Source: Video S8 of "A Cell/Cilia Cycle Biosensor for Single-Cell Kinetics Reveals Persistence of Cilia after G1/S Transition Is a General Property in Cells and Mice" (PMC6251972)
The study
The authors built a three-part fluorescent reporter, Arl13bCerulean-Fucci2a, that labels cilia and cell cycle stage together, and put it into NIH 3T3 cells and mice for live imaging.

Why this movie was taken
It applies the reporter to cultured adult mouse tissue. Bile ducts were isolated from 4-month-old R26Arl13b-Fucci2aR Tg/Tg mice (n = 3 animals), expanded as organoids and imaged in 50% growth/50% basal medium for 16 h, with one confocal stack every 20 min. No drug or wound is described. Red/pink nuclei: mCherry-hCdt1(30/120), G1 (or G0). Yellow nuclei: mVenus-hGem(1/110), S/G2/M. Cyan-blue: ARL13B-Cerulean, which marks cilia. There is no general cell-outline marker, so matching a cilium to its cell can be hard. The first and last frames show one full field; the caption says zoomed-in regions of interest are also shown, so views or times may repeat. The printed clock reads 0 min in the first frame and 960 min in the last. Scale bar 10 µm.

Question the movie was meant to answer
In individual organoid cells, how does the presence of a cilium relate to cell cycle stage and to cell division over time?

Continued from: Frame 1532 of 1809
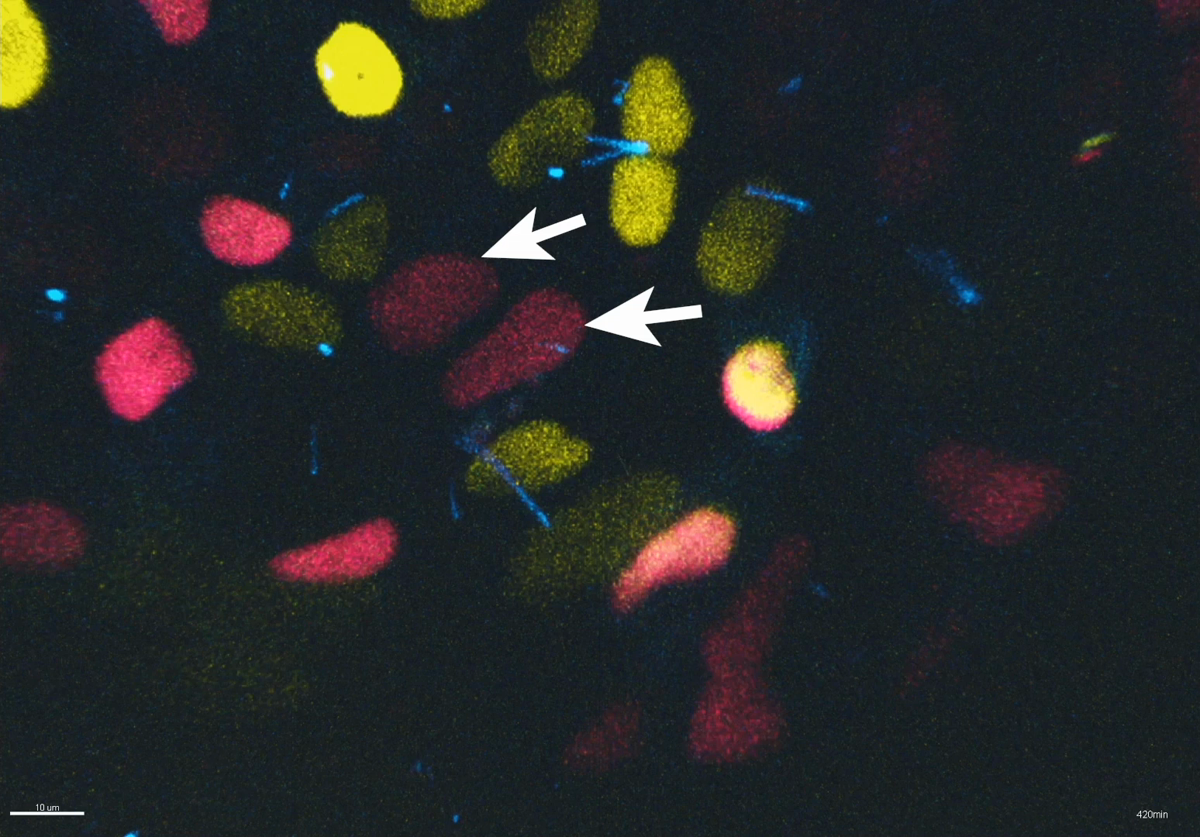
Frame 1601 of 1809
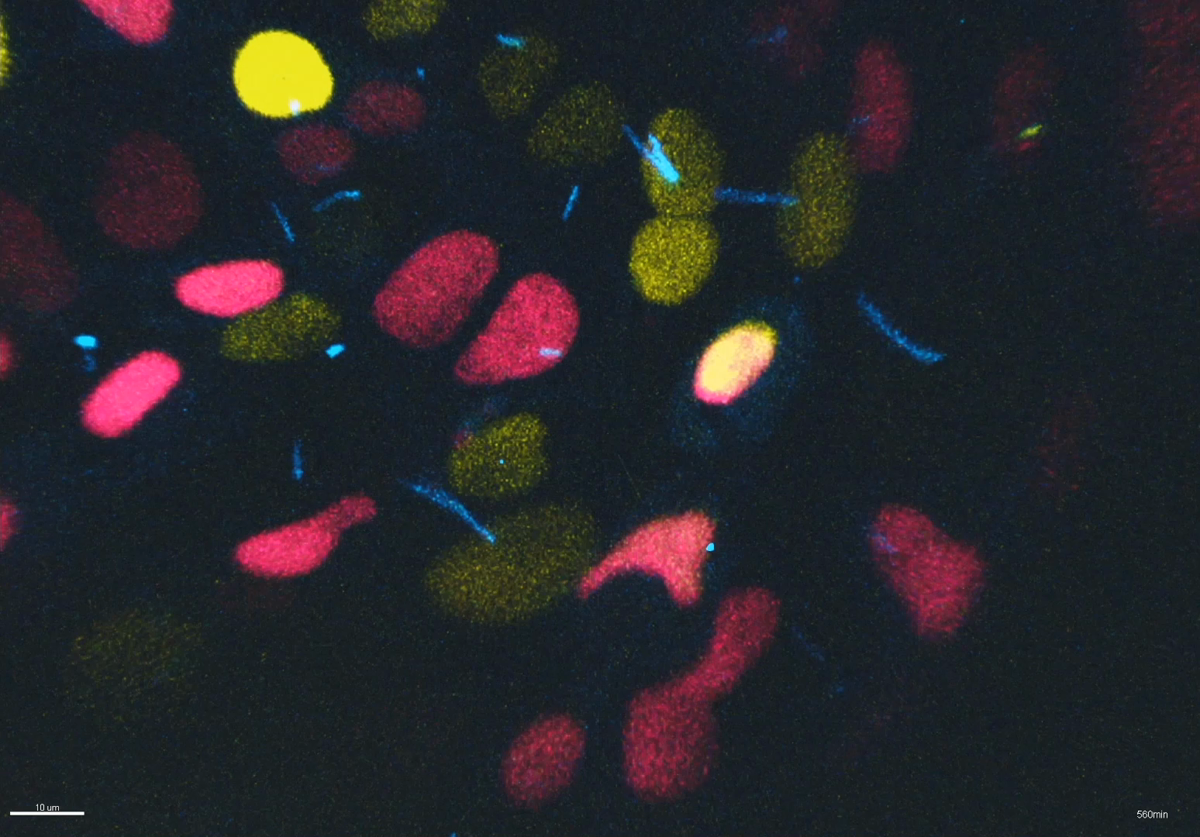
The arrowed sisters keep advancing through G1 while only one appears to have rebuilt a cilium. From 420 to 560 min hCdt1 rises steadily in both, with no hGem. A 3 µm ARL13B streak turns at almost every time point but stays over the lower sister without clearly lengthening, strengthening its claim to a short cilium; the upper has none visible. In other cultured cells, the daughter inheriting the older centriole ciliates first, and sisters in the mouse neural tube also usually ciliate out of step (PMC3491994), so that may explain the asymmetry, though one cilium could be out of focus.

The long rod near the lower hGem pair pivots about the end that follows the larger hGem nucleus. That cell is probably its owner, supporting a cilium in S/G2. The paired rods also stay with the two touching hGem nuclei.

The lower-left cell's dispersed hGem is gone by 440 min, completing a probable mitosis. The dim hGem oval that remains there is the neighbour already present before the dispersal, and it stays compact to 560 min, which argues against focal drift as the cause.

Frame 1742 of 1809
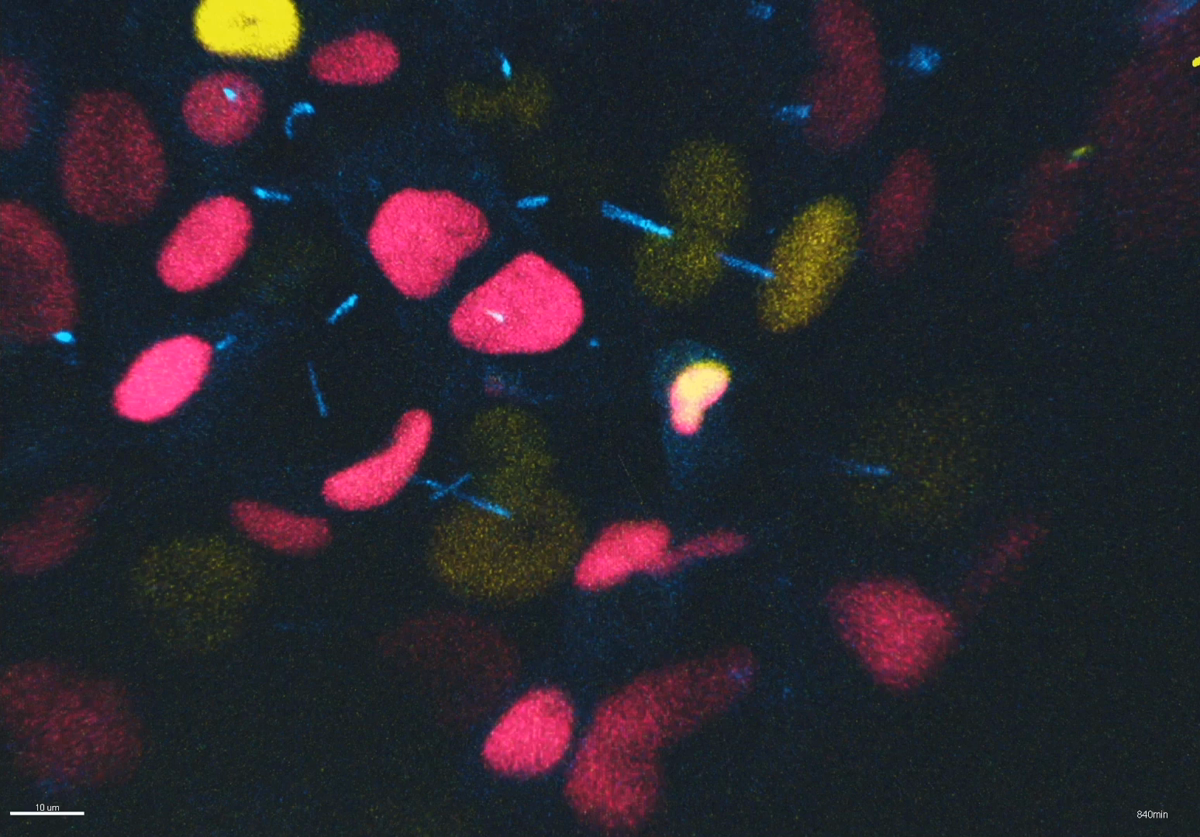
The arrowed sisters remain in G1 or G0 more than eight hours after their hCdt1 first appeared. From 560 to 840 min hCdt1 brightens in both, their nuclei fill out, and neither gains hGem. The lower sister keeps its short ARL13B streak over the nucleus, strengthening its claim to a cilium that re-formed in G1/G0 yet stays short or is seen partly end-on. The upper sister still has none securely assigned; a rod drifts closer but could be a neighbour's.

hGem-positive cells still appear ciliated, but two become harder to stage. One rod keeps an end against the right-hand hGem nucleus, favouring that cell as owner, yet hCdt1 rises there along with hGem; the larger nucleus of the lower pair, beside its long rod, gains hCdt1 too. The brightest hGem nucleus shows no such shift, so this is not a general imaging change, though overlapping hCdt1 nuclei could contribute. The V beside the touching pair, whose nuclei stay purely hGem-positive until about 800 min, closes into a nearly straight line and remains the cleaner S/G2 case.

A nearby ARL13B spot turns into a rod, probably by tilting. The double-positive nucleus shrinks and becomes lobed, again suggesting a dying cell.

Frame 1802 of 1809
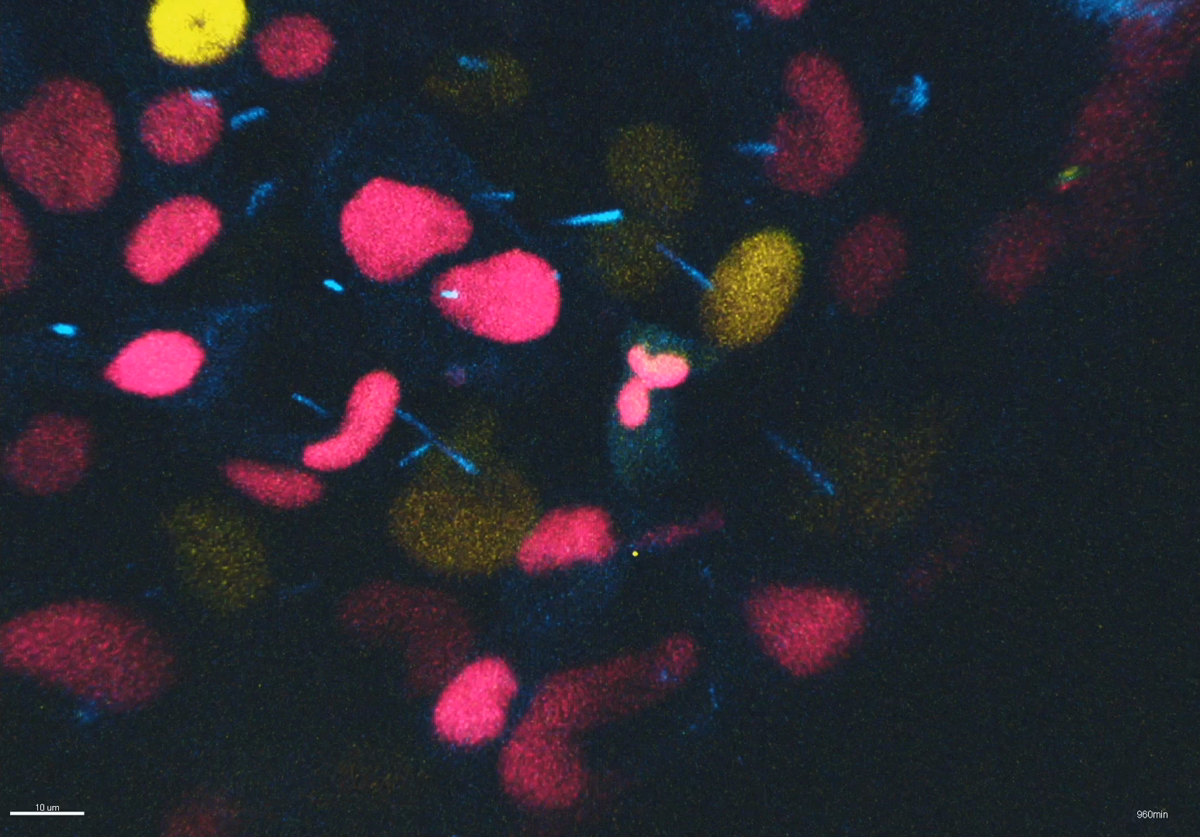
The double-positive cell crosses a point of no return while its neighbours hold their phases. Over 60 min its nucleus only becomes more lobed, then between 900 and 920 min it abruptly loses hGem as the cytoplasm gains a faint hGem signal. The nucleus is left as three hCdt1-bright lobes that stay together to 960 min. This is the event already seen in the first region, and slow fragmentation followed by sudden leakage still fits death better than division.

The arrowed sisters end in G1 or G0, with no hGem. The lower sister's short ARL13B streak shifts from over its nucleus to the edge facing the upper sister, so its ownership is slightly less secure.

The long rod by the lower hGem pair swings its free end while its other end stays at the larger nucleus's border, and the right-hand hGem nucleus also keeps its rod. These rods have the clearest owners, but both nuclei end with more hCdt1 relative to hGem than they had hours earlier, so their S/G2 identity is less certain. Without cell outlines, ownership remains inferred even in this enlarged view.

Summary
Cholangiocytes use the mother centriole to anchor a primary cilium and, in mitosis, to help organise the spindle, so each division must reconcile the two. Here hCdt1 reports G1/G0, hGem reports S/G2/M and ARL13B reports cilia, in two overlapping enlarged regions of one organoid over 960 min. The organoid cycled asynchronously. Several nuclei passed from hCdt1 through double-positive to hGem, including two neighbours between about 140 and 280 min, with ARL13B rods kept beside them. Three cells probably divided. One lost its adjacent ARL13B between 220 and 240 min while its hGem was still compact; hGem then dispersed by 260 min and was gone by 300. Two faint hCdt1 nuclei flanked its site by about 440 min, and one had ARL13B nearby from about 640 min. A giant hGem-positive cell faded between 20 and 40 min, and its probable daughters appeared at about 320 min, the lower with a short ARL13B streak from about 360 min. A third cell's hGem dispersed by 400 min and was gone by 440; two small hCdt1 nuclei emerged around its site by about 580 to 640 min. Both arrowed pairs stayed in G1/G0. By 960 min more nuclei were clearly hCdt1-positive, though drift changed which cells were in view.

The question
The movie answers this partly. Cilia are probably present in G1/G0 and persist through S entry into S/G2, so a cilium does not mark a non-cycling cell. The best case is the paired rods beside the two switching nuclei (frames 1463–1601). The long rod pivoting at an hGem nucleus (1601, 1802) has a clearer owner, but that nucleus slowly gained hCdt1, so its late phase is uncertain. One probable mother kept a bright cilium until one time point before her hGem dispersed (863, 1463), which suggests loss just before nuclear envelope breakdown, and one probable daughter in each arrowed pair regained one hours later in G1/G0 (1073–1193; 1532–1802). No chromosome separation is visible, daughters are inferred, and without cell outlines no cilium's owner is certain. Only one mother showed the order of cilium loss and hGem dispersal, and focal drift and 20 min gaps limit its precision.

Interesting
1. Probable sisters may re-ciliate unequally. In both arrowed pairs only one nucleus gained a plausible cilium, perhaps because it inherited the older centriole, as in other cultured cells; sisters in the mouse neural tube also usually ciliate out of step (PMC3491994). Confidence is low: two pairs, and a cilium could be out of focus. Test with a membrane marker, an older-centriole marker and deeper stacks.

2. The mother's cilium vanished within 20 min without first shrinking, while cilia elsewhere swung, folded and opened. Abrupt loss would suit whole-cilium shedding, the commonest route in cultured mammalian cells (PMC6699714), but fast resorption or movement out of focus could look the same. Test with imaging every minute and a second axoneme marker, looking for released cilia in the lumen.

3. One persistently double-positive cell became lobed, then lost nuclear hGem at 900–920 min as the cytoplasm gained signal. Death is likely, though abnormal mitosis remains possible; its double-positive state may reflect failed reporter degradation, replication stress or autofluorescence. Test with a caspase-3/7 reporter, DNA dye, γH2AX staining and unlabelled controls.

